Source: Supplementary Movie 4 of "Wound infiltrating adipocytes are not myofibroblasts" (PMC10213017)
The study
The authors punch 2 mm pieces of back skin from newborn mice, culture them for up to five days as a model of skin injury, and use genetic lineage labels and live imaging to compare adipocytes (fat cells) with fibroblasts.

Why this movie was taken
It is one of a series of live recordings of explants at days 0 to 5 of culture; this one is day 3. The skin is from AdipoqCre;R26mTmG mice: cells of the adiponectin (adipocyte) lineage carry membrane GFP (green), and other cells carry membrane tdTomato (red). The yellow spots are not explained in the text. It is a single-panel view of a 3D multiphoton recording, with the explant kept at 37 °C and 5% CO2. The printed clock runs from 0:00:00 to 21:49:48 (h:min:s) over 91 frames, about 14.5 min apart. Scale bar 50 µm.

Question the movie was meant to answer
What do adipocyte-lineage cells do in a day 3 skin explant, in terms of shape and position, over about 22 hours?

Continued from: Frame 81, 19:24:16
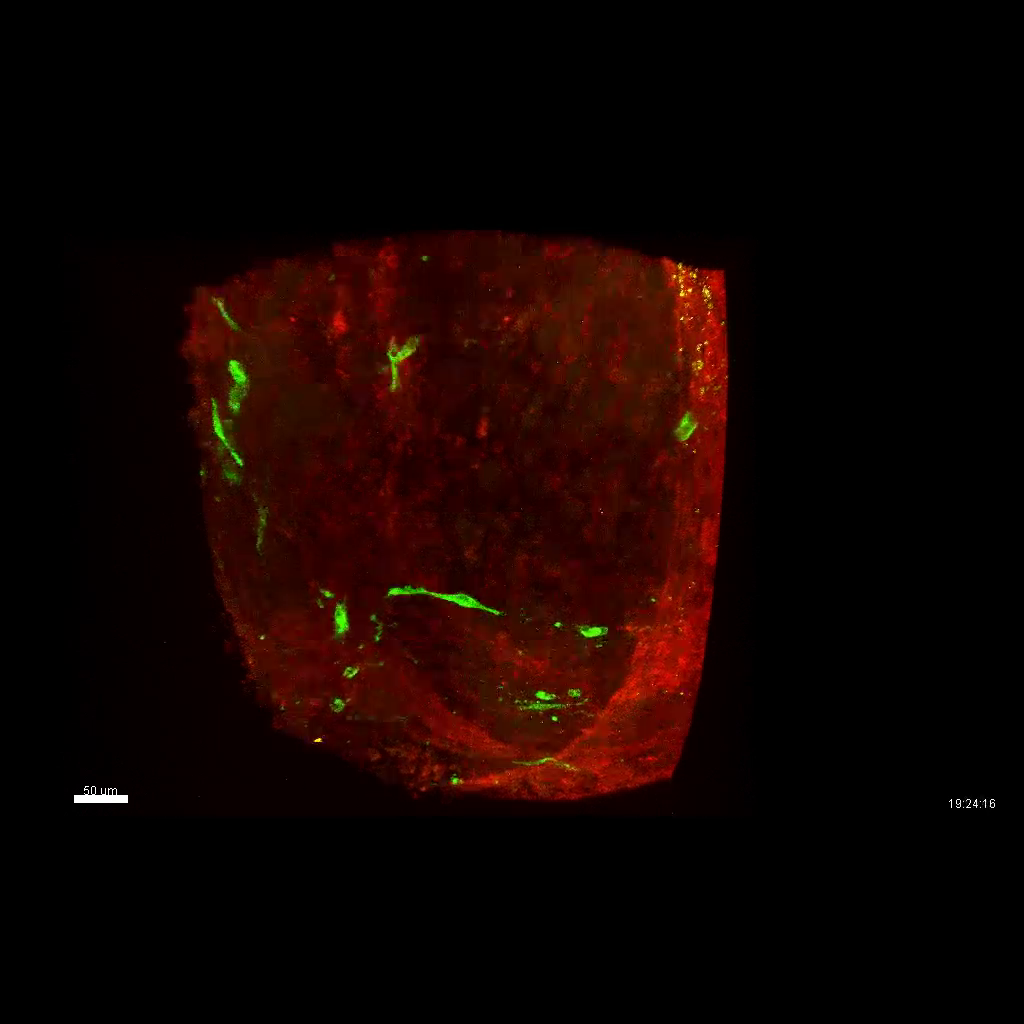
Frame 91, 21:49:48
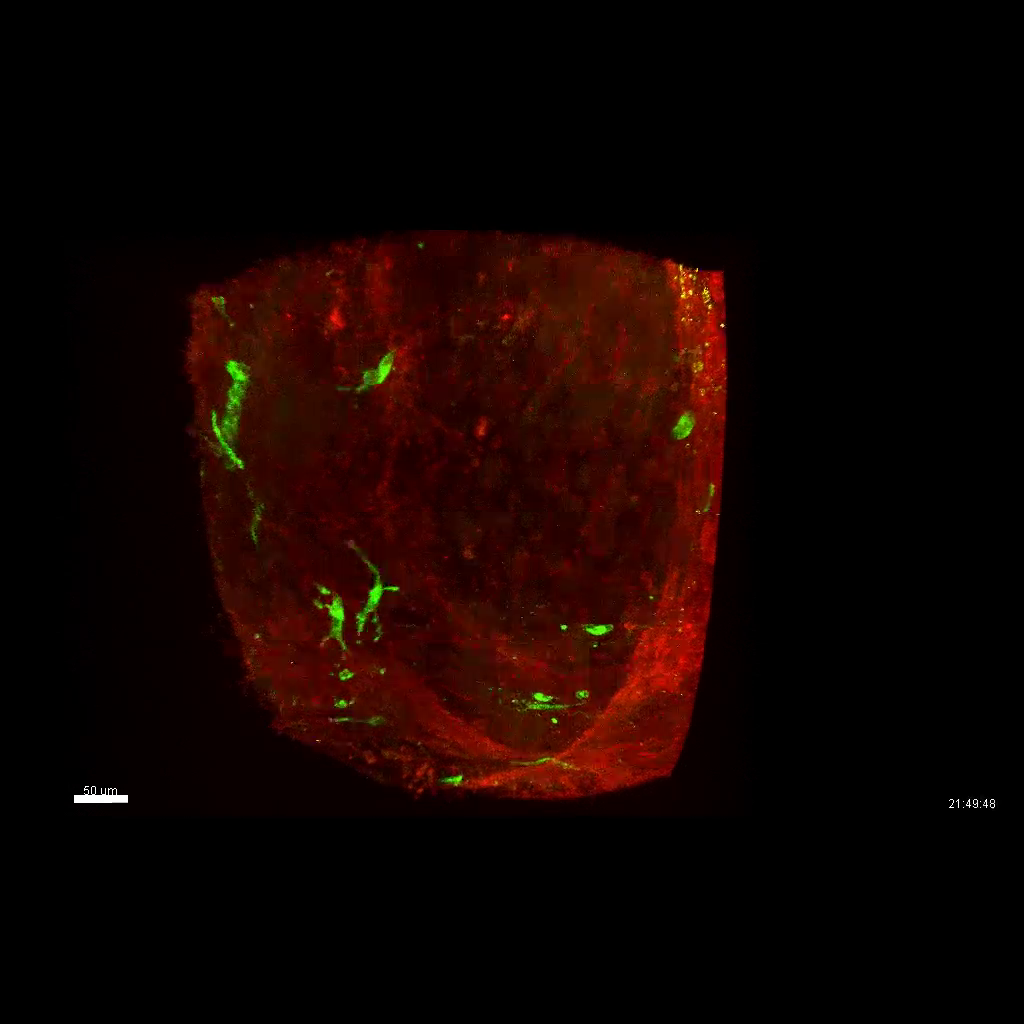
The large adipocyte-lineage cell finishes its advance, then repolarises across its former path. Its rear withdraws about 50 µm by 20:08, and its body moves about 60 µm by 20:37, compacting to roughly 40 µm. It then extends new processes at right angles, deeper into the tissue and toward the near edge, spanning about 80–90 µm. This probably reflects rear contraction, then competing protrusions choosing a new axis, although part of the edgeward arm may be GFP specks already there.

Its neighbour also spreads, roughly doubling its length with a forked tip. The interior Y-shaped cell replaces its fork with one broad arm, stretching to about 75 µm at 20:22, then shortens to under 40 µm by 20:37, moves further in the same direction and sends out one thin side process, which fits exploratory movement. The far-side column is continuous from 20:22, and the spindle cell beside it now lies about 50 µm from its 10:40 position. The stranded body stays compact, its identity unresolved. The hollow body drifts further from the lobed cell, which never recovers.

Over 22 hours, most of these lineage cells reshape in place, but at least two translocate. Their shapes and movement resemble those of fibroblasts, but no fibroblast is separately labelled for comparison, and this movie cannot show gene expression or how they lost lipid.

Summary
Many adiponectin-lineage cells in this injured skin have the elongated, motile form of fibroblasts. At 0:00 the clearest cells are already spindle-shaped or branched, while some far-side bodies are still rounded and about the size of day 0 fat cells, so much of the change happened earlier. Motility of this kind is generally driven by actin protrusion and myosin contraction, neither of which is labelled here.

Until about 8 h, processes mainly retract and re-extend in place. One cell rounds up by 4:51, becomes lobed from about 5:50 and never recovers. Far-side GFP bodies separate and rejoin repeatedly. The large branched cell first gathers toward one end, then reverses: its opposite process lengthens from about 8 h, its old arm withdraws by about 15 h, and its body advances quickly after 18 h, as the rear link breaks. By 20:37 the GFP-rich bulk lies roughly 150–200 µm from its 10:40 position, then extends processes along a new axis. A far-side spindle cell also moves, about 50 µm from 10:40 to the end. An interior cell, faint at 16:29, probes, branches and probably moves about 50 µm.

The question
Many day 3 adipocyte-lineage cells are elongated and dynamic: they extend, retract, branch and round up, and most remain near their starting places. At least two translocate: the large cell (10:40, 16:29, 21:49) and, more slowly, the far-side spindle cell (10:40, 13:34, 21:49); the interior cell is a probable third. Shape change in place shows best in the far-side column (0:00, 4:51, 7:45), and rounding at 4:51.

The movie answers the question partly. Shape and position are clear for several cells, but only about a dozen are visible, depth is collapsed into one view, and identity is uncertain where bodies touch or break. It cannot show lipid loss, gene expression or what happens on other days. A fibroblast-like shape is not evidence of conversion: reviews differ on whether wound adipocytes become fibroblasts (PMC10920283) or move while keeping their lineage (PMC10461395).

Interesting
First, the large cell reverses its polarity, then leaves a compact GFP body behind when its rear link breaks around 18:26. The body could be torn cytoplasm or a second cell; two GFP swellings that merge by 1:12 make two cells plausible from the start. I am confident of the reversal, not of the body's identity. A nuclear label would settle this, and myosin inhibition would test whether contraction drives rear release.

Second, the far-side bodies part and rejoin along almost the same column, with gaps at about 2:54–5:34, 10:55–11:38, 15:16–15:46 and 18:11–19:24. They could be neighbouring cells re-forming contacts, or one cell with a thinning neck. The cycling is fairly clear, the cell number is not. Multicolour lineage labelling and nuclear imaging would distinguish these.

Third, remains of the lobed cell persist near its origin from about 6 h to the end, and a hollow body about 11 µm across separates from it around 17 h and drifts away. This may mean cell death with slow clearance, perhaps because explants lack recruited blood phagocytes. Death is likely, the cause is a guess. Imaging a caspase reporter with labelled macrophages, with and without added macrophages, would test both.

